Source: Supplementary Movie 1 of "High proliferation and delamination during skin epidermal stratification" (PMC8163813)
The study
The authors ask how the single-layered epidermis of the mouse embryo becomes stratified, and whether this is tied to the orientation of cell division in the basal layer. They use mutants lacking centrosomes, skin explants, time-lapse imaging and measurements of tissue growth.

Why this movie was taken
To follow individual basal progenitor cells and their progeny in living skin. Lateral skin from E13.5 embryos carrying the CAG::H2B-EGFP reporter was left to form rolls and embedded in agarose or Matrigel, so that the depth of the epidermis lies in the image plane. No mutation or drug treatment is stated for this movie. It is a single greyscale panel; the grey signal is H2B-EGFP, which marks nuclei and chromosomes. Yellow dots mark the basal cell being followed and its progeny. The epidermal-dermal interface is not drawn in the frames shown. Frames are 7 min apart, during E13.5-E14.5; no clock is printed. Scale bar 10 µm.

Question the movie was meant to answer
What does the marked basal cell do over time, and where do it and any progeny lie relative to the neighbouring nuclei?

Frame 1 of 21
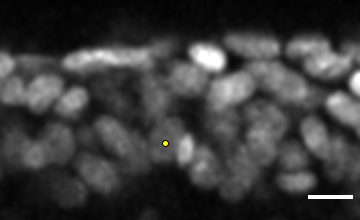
This is embryonic mouse back-flank epidermis seen side-on as it turns from a simple sheet into a layered barrier. Basal progenitors sit on the basement membrane above the dermis and divide. Their progeny either stay basal or move outward as suprabasal cells, beneath the periderm, a thin temporary covering. In other work on this tissue, a division along the membrane can leave both daughters basal, while a perpendicular one places a daughter directly above. Cells can also leave the basal layer after division by delaminating, so the film must show both how the marked cell divides, if it does, and where its progeny later settle.

H2B-EGFP reports only chromatin, so layers must be inferred from nuclear shape and depth. The elongated nuclei along the outer edge are probably periderm, and the rounder ones beneath them suprabasal cells. The deeper, crowded nuclei probably include the basal layer, but some may be dermal, since the interface is not drawn.

The marked progenitor appears to be in interphase: its nucleus is large, rounded and dim, about 7-10 µm across, with diffuse chromatin and no metaphase plate. The small, brighter nucleus pressed against it has more compact chromatin or is seen edge-on; one frame cannot say which. No division orientation is set yet.

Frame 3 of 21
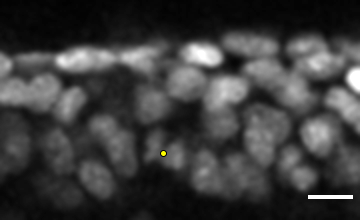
The marked progenitor has probably entered mitosis and is condensing its chromosomes. Its chromatin turned mottled, with dark patches, by the first 7 min, as expected in prophase. By 14 min the smooth nuclear oval has gone and two irregular chromatin bodies flank the single dot, side by side and about 5 µm apart.

The simplest reading is one prometaphase chromosome mass seen as two clumps. Separating sister sets are unlikely: neither body is a compact bar, neither has the brightness expected of anaphase chromosomes, and 7 min is short for going from an intact-looking nucleus to anaphase. The division axis is therefore not yet readable. The body nearer the bright small neighbour could still be that neighbour, which is lost as a separate bright object in the same 7 min. It perhaps left the focal plane or turned, so compact, lasting chromatin is not established for it.

The chromatin stays at the deep edge of the crowded nuclei, with rounder, probably suprabasal nuclei outward of it, so the progenitor enters mitosis from its basal position without having moved out first.

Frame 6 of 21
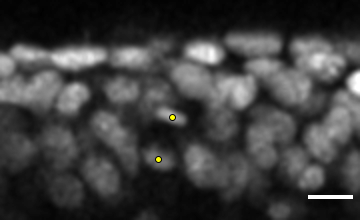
The marked basal progenitor has divided steeply to the tissue plane, sending one chromosome set outward and leaving the other at the deep edge. Its chromatin stayed clumped, as in prometaphase, then gathered into an irregular band roughly parallel to the skin surface, probably a metaphase plate. Within the next 7 min two compact sets separated to about 10 µm apart, as in late anaphase or telophase. Their axis lies only about 15-20° from the inside-outside direction, so the spindle presumably stood nearly upright. In other work at E14.5, most divisions this steep placed one daughter suprabasally [PMC6592681].

The outer set is a thin bar, consistent with a plate seen edge-on, now just beneath the rounder suprabasal nuclei. The inner one is dimmer, perhaps partly out of focus. Division has thus placed one daughter's chromatin above the other without prior delamination, but H2B cannot show cytokinesis or whether the outer daughter retains basal contact.

A suprabasal neighbour just beneath the periderm probably also finishes mitosis: a bright chromatin ring appears, becomes a crescent, then a rounder nucleus within 14 min, as expected of one reforming daughter seen along its division axis. Its sister is not seen. Early suprabasal cells are known to keep dividing [PMC12331242], so this layer may be growing from within too.

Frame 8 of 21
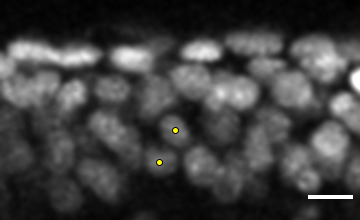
Both daughters are leaving mitosis and rebuilding interphase nuclei, and the outer one has settled back toward its sister. Within 7 min the outer chromosome bar turned steeply and dimmed, and by 14 min it had broadened into an oval with diffuse H2B-EGFP, as expected when chromosomes decondense. The inner daughter's nucleus also rounded up but stayed at the deep edge.

The nuclei closed from about 10 to 8 µm apart, mostly because the outer one moved roughly 3 µm inward while neighbouring nuclei largely held their depth. It is still about 8 µm outward of the deep neighbour's centre, but is separating from the suprabasal row. The axis remains steep, about 27° from the inside-outside direction.

The outer nucleus may simply be recentring in its new cell as the spindle disassembles. Alternatively, the cell may be pulling back toward the basement membrane. In E16.5 epidermis, oblique divisions whose outer daughter keeps basal contact turn planar within an hour, whereas divisions as steep as this one usually hold their angle and almost never keep contact [PMC6959978]. A pull through retained contact would therefore be unusual by that standard. Without a membrane marker, its layer is still undecided.

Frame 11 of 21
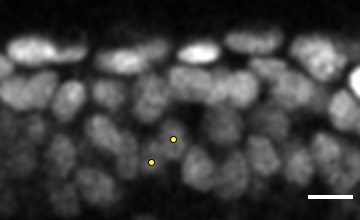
The daughter pair is tilting away from its steep division axis toward the tissue plane, so the outer daughter is probably moving back toward the basal layer. The line between the two nuclei swings from about 27° to 44° off the inside-outside direction in the first 14 min, then changes little for the next 7. The outer nucleus sinks 2-3 µm while the inner moves sideways, so their depth gap falls from roughly 7 to 5 µm or slightly less. The deep neighbour beside the pair holds its depth and some other adjacent nuclei shift inward by less, so tissue drift explains little of this.

This weakens simple recentring, which need not rotate the pair, and favours the outer cell re-entering the basal level. It could be pulling through retained basal contact, or crowding by neighbours could be turning the pair. The outer nucleus has grown larger and dimmer, as expected in early G1. The inner one is somewhat dimmer still and its outline blurs into its sister's, so the angle is good only to about 10°. The outer daughter still sits higher, so its final layer remains open.

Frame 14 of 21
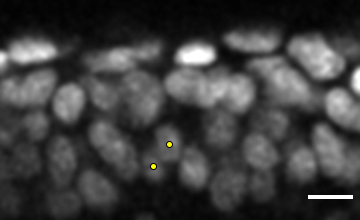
The daughter pair has stopped turning toward the tissue plane and now rests at an oblique angle, with one nucleus still above the other. Its axis varies between about 36° and 44° off the inside-outside direction without a trend, and the depth gap stays near 5 µm. The outer daughter sinks only about 1 µm, much like its sister and several nearby nuclei, so this inward shift need not be active return to the basement membrane.

The pause suggests reorientation comes in steps, perhaps because neighbours leave little room beside the inner sister, but it could also be the end point. The inner nucleus lies level with the deep neighbour beside it. The outer one, now a clear interphase oval, overlaps the depth range of other deep nuclei while sitting just below the suprabasal row. Retained basal contact remains possible but gains no new support here.

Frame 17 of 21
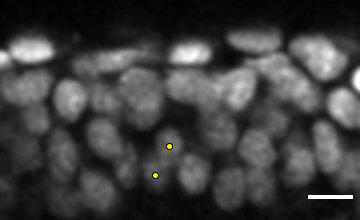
The daughters remain stacked obliquely, and the outer one makes no clear progress toward its sister's level. Their axis stays roughly 30-42° off the inside-outside direction without a trend, and the depth gap stays near 5 µm. The pair looks steepest at the end, but the inner nucleus itself has hardly moved in that last 7 min, so no real turn back is established.

Both daughters instead sink together: the outer nucleus by nearly 1 µm and the inner by 1-1.5 µm over the 21 min, while the deep neighbour beside the pair also goes about 1 µm inward. Local repacking or growth of this stretch of basal layer could carry them all down without active pulling by one cell. The suprabasal row does not move with them.

On the other side, what looked like one long nucleus resolves into two, the smaller next to the inner daughter. Neither shows mitotic chromatin, so these are probably two overlapping interphase cells sliding apart or shifting in focus. Such crowding could be limiting reinsertion, although the outer daughter may still touch the basement membrane unseen.

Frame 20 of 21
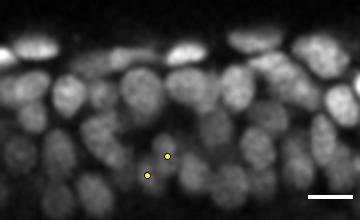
The outer daughter sinks a little further toward the basal level, this time relative to its neighbour. Its nucleus moves inward by about 1.5 µm, nearly all of it in the first 14 min, while the deep neighbour beside the pair holds still and the inner sister goes down by less than 1 µm. The suprabasal row does not follow, leaving a wider gap above the daughter, so tissue drift is a poor explanation.

The inner nucleus shifts 1-2 µm sideways, and the outer one is elongated along the inside-outside direction, about 8 µm long, as it settles between its sister and that neighbour. Its deep half now lies beside the outer half of the neighbour's nucleus. This fits wedging into the basal row as space opens, whether the cell pulls through retained basal contact or is pushed from above.

The pair now lies about 45° off the inside-outside direction, with a depth gap near 4 µm, so reinsertion is still incomplete. A shift this small in one pair is only a little larger than the frame-to-frame scatter.

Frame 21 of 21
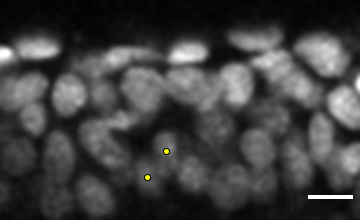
The daughters end the film still stacked obliquely, and the outer one has not continued toward its sister's level. Its nucleus lies slightly less than 1 µm farther outward, leaving the pair roughly 35-40° off the inside-outside direction with a depth gap of 5-6 µm. The deep neighbour beside it holds still, so this is within frame-to-frame variation rather than outward migration.

Both nuclei remain in interphase. Since anaphase, when the sets lay about 10 µm apart and nearly upright, the pair has closed up and tilted partway toward the tissue plane. In a companion movie of another steep division, the sisters stay about 10-12 µm apart and within about 25° of upright for just as long, so the closing seen here is not simply what nuclei do after mitosis. Partial reinsertion fits, probably through retained basal contact, though crowding could produce it too.

Thus a steep division has not produced a clear suprabasal daughter: the outer nucleus overlaps the deep neighbour's depth and sits about 5 µm below the suprabasal row, so the best reading is that it stays in the basal layer. Later delamination remains possible.

A bright, elongated nucleus has also come into view between the suprabasal row and the deep cell on the inner sister's side, perhaps a cell squeezing between layers.

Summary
Embryonic epidermis stratifies as basal progenitors divide and their progeny either stay basal or move outward beneath the periderm. At 0 min the marked progenitor has an intact nucleus at the deep side of the crowded nuclei. Its chromatin turns mottled by 7 min, is clumped as in prometaphase at 14-21 min, gathers into a probable metaphase plate near 28 min, and separates by 35 min into two sets about 10 µm apart, only about 15-20° from the inside-outside direction. By 49 min both daughters are rebuilding interphase nuclei, and the outer one has come back about 3 µm. The pair tilts to about 45° by 70 min, then fluctuates between about 30° and 45°, ending near 35-40° at 140 min with a depth gap of 5-6 µm. The outer daughter sinks about 7.5 µm in all, against about 1-1.5 µm for the deep neighbour beside it. This fits partial reinsertion, perhaps through retained basal contact, although crowding or pushing from above could contribute.

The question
The marked cell divides steeply, yet its outer daughter does not join the suprabasal row. At frame 6 that daughter's chromosomes lie about 11 µm outward of the deep neighbour's centre. By frame 21 its nucleus is about 5 µm outward, much as the mother's was in frame 1, and overlaps the neighbour's depth. The inner daughter ends at the deep edge, about level with that neighbour or slightly below. The best reading is that both daughters stay in the basal layer. A companion movie gives the contrast: there, after a similarly steep division, the sisters remain about 10-12 µm apart and nearly upright. In other E14.5 work, about nine in ten divisions within 20° of upright gave a suprabasal daughter [PMC6592681], so this outcome shows that division angle alone need not fix the layer. The movie clearly shows the division (frame 6) and the outer nucleus's return (frames 6-11), and more weakly its later sinking. The interface, membranes and fate markers are missing, and the pair remains oblique, so basal contact itself is not shown.

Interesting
First, the return slows down: about 5.5 µm in the 35 min after anaphase, then about 2 µm over the next 70 min, part of it shared by the neighbour. Spindle disassembly, cortical relaxation or a pull through a basal process might drive the fast part, and adhesion or available space limit the rest; a single decelerating process would also fit. Divisions this steep almost never kept basal contact in E16.5 skin [PMC6959978], so E13.5 cells may differ. Confidence is moderate for one cell. Membrane and myosin reporters, with laser cuts to any basal process, would test this.

Second, the inner daughter holds its depth during its sister's fast return, then sinks about 3.5 µm, more than its deep neighbour. The sister wedging in beside it might be pushing it down or aside. Confidence is low, since this nucleus is dim and touches its sister. Three-dimensional tracking with a labelled basement membrane, in crowded and stretched explants, would test it.

Third, a nucleus-free region persists between the outer daughter and the suprabasal row. It could hold the daughter's own cytoplasm, suggesting an elongated cell, or out-of-plane neighbours, or fluid space. Confidence is high that it is free of bright nuclei in this plane, low about its content. Mosaic membrane labelling would distinguish these.

